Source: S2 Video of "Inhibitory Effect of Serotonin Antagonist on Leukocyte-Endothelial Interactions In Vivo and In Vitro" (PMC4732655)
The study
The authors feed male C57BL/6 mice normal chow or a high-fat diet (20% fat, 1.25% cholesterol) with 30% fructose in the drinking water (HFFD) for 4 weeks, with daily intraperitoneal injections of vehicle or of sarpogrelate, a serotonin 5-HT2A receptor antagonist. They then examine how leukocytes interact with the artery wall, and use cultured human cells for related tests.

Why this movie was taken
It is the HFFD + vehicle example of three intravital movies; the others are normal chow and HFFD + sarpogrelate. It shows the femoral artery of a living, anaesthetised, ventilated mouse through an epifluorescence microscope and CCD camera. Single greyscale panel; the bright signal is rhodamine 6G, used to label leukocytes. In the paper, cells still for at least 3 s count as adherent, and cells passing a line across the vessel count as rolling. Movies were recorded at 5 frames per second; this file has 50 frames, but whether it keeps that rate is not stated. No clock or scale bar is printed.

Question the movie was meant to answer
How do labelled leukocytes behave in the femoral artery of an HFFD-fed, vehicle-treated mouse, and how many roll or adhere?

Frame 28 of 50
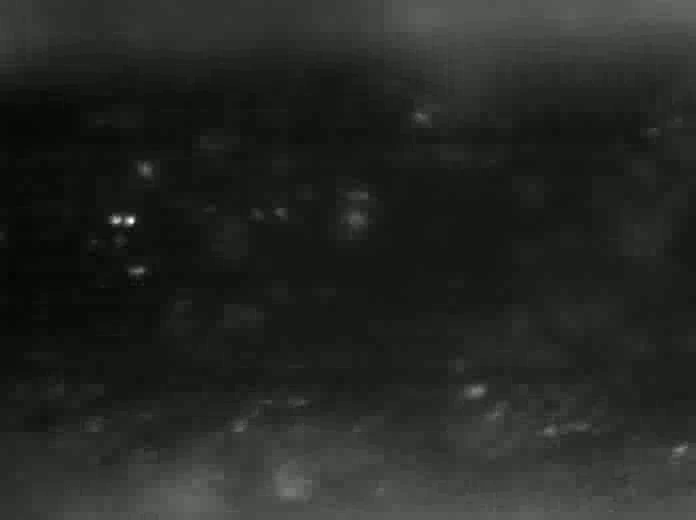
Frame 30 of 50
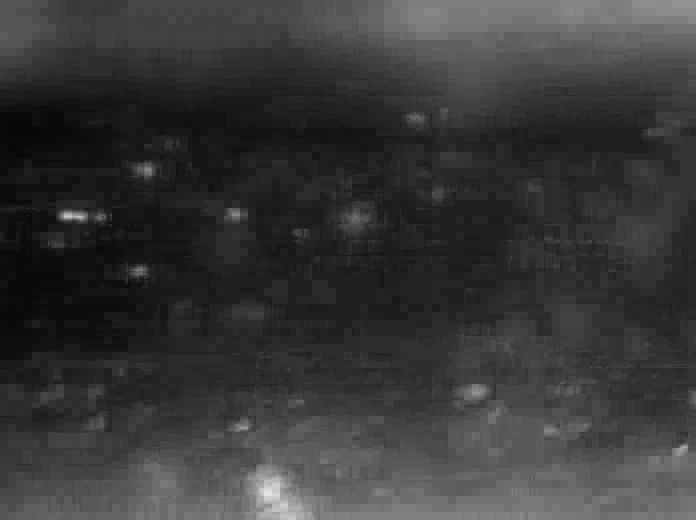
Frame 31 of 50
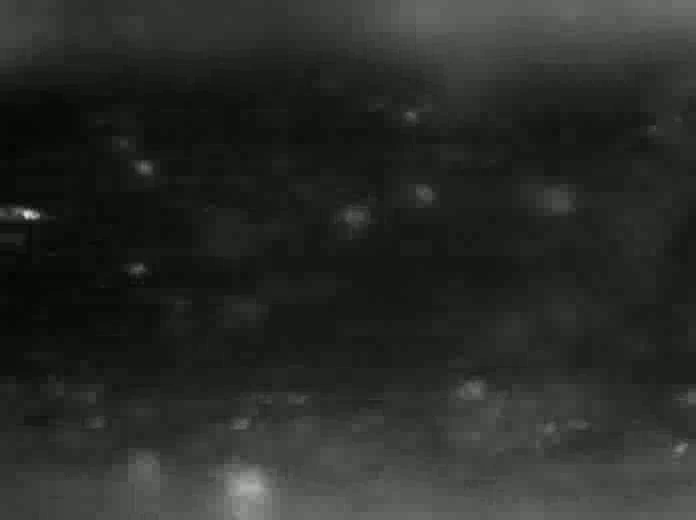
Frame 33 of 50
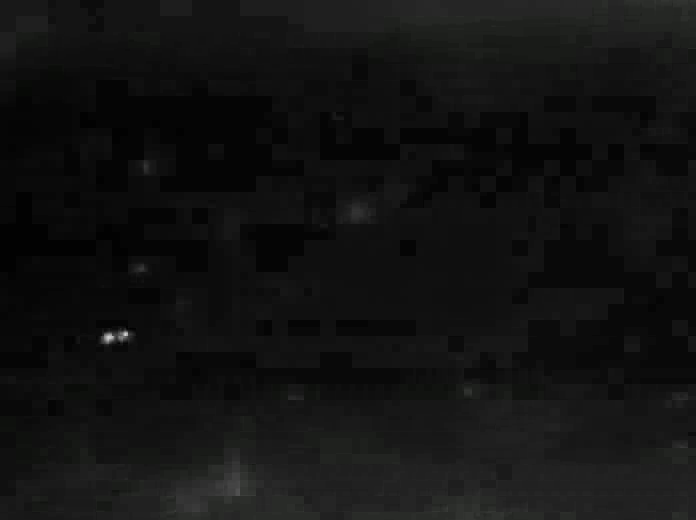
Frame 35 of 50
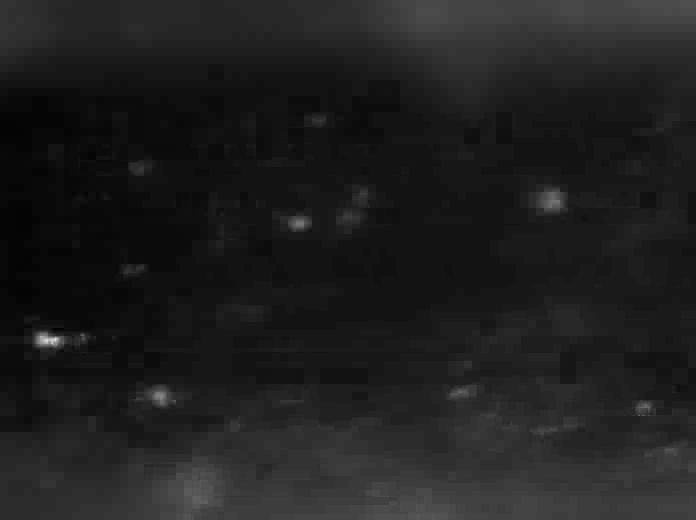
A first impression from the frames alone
Large blurred bodies glide steadily downstream outside the sharp lumen, an uncounted moving population. Seen: a large soft bright body lies in the lower wall band in frame 28 and shifts downstream in frames 29, 30 and 31. A second such body ahead of it moves a similar distance. Similar bodies follow in frames 34-38 and 44-47, all in the direction of lumen flow and without obvious stop-and-go. The notes treat this band as static wall tissue. Inference: these may be leukocytes rolling out of focus on the curved near or far wall, so the in-focus count would miss rollers. They may instead be cells in a small parallel vessel or vasa vasorum. The companion femoral vein is less likely, because its flow should run the opposite way. Identity between skipped frames is by eye.

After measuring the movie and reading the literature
Blurred cells drift along the artery's edge
In one film, blurred bright bodies (5 of 5 tracked without assuming a direction) travel along the lower edge of the artery the same way and about as fast as the sharp rolling white blood cells, so they are probably labelled cells below the focal plane, but whether they are in this artery or in a neighbouring vessel is not settled.

The test that would decide which vessel holds these bodies, a focus stack or labelled wall, cannot be run here. What follows separates motion, which is seen, from cause, which is not.

The motion is real. In the band below the lumen of the HFFD + vehicle artery, a tracker with no preferred direction finds five blurred tracks, all five leftward, at a median of 20 px/frame; shuffled frames give 0.1 tracks on average. They cover the first reader's intervals around frames 28-38 and 44-47. Three earlier bodies appear as slanted lines in the kymograph and a left-seeded tracker, but the direction-free tracker did not recover them. Static wall cells move about 5 px at most. A speed scan agrees, at -20 px/frame, although a crude crossing count was weak, 3 against 1 for the mirror.

The bodies go the same way as in-focus rollers, 7 of 7 leftward at 11-30 px/frame. They are two to three times as wide. I think the simplest reading, at about 50%, is leukocytes rolling on the artery's side wall below focus. The authors state that only the anterior half is clear, and their drawn margin in Fig 2A, if the field is comparable, passes where the bodies run.

Two measurements count against this. The bodies lie 40-80 px outside the brightness edge of the lumen. And blur does not grow gradually toward the edge, as a curving wall predicts: width is flat to y 420, then jumps beyond 455, with no detections between and different filters for the two groups. A second vessel running with the artery is therefore almost as likely, about 42%.

The other two movies show nothing comparable in the lower band: none in S3, and two very slow drifts in S1. Both show rightward blurred motion beyond the upper edge. In normal chow, S1, 11 crossings against 0 at the mirror speed occur although the group is plotted at zero rollers. A companion vein is plausible there but untested, since arterial direction in those movies could not be read. With one movie per group nothing can be said about diet or drug.

"Uncounted" is not shown: the passages read do not say how blurred cells were scored. All four figures were viewed; only Fig 2 shows this experiment. The nearest opened paper, PMC3098847, carries the same anterior-half limit. What remains is five blurred tracks in one movie: a caution about focus and margins, not a biological discovery.

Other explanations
1. Cells in a second small vessel beside or below the artery (branch, curving venule, vasa vasorum), about 42%. For: outside the brightness edge; abrupt rather than gradual blur; S1 and S3 show a moving band beyond the other edge. Against: same direction and speed range as arterial rollers; no second wall is visible.
2. Companion femoral vein for the lower band, about 5%. Against: a vein should run opposite to the artery; these 5 of 5 tracks run with it.
3. Flicker, compression or sway, about 2%. For: strong brightness jumps and visible blocks. Against: shuffling leaves 0.1 tracks, static cells hold position.
4. Cells crawling in tissue, under 1%: far too fast if recorded rate and a x20 scale hold (assumed).
Upper band of S1/S3: a vein is plausible but untested, because arterial direction in those movies could not be read.

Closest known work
Nearest opened: PMC3098847, mouse femoral artery, rhodamine 6G, x20 water objective, same camera; same statement that only the anterior half is clearly seen. It counts adherent cells; passages found mention no blurred movers.
PMC4732655 (source, opened): the movie itself.
PMC3680395 (opened): in vivo femoral artery diameter, no leukocytes.
What is left as new: only the specific sight of 5 blurred tracks outside this lumen's brightness edge in one movie. Seven searches found no report of it; they cover titles and abstracts, so this is weak evidence.

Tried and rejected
Sway, flicker and block artefacts rejected. My first body and roller trackers assumed leftward motion; repeated without that prior, which confirmed 5 bodies and 7 rollers but not the three earlier bodies. Gradual blur with distance, expected for a curving wall, was tested and not found. S2's upper band: rightward at y 0-20 (0.13, CI 0.06-0.21, null SD 0.04) but not distinguishable from zero at y 20-45 (0.08, CI -0.02 to 0.18), so I no longer lean on it. Arterial direction in S1/S3 not measurable: streaks occupy one frame, speed scans nearly flat and peaking at the scan limit. Absolute speed not given: file frame rate and pixel size unverified.

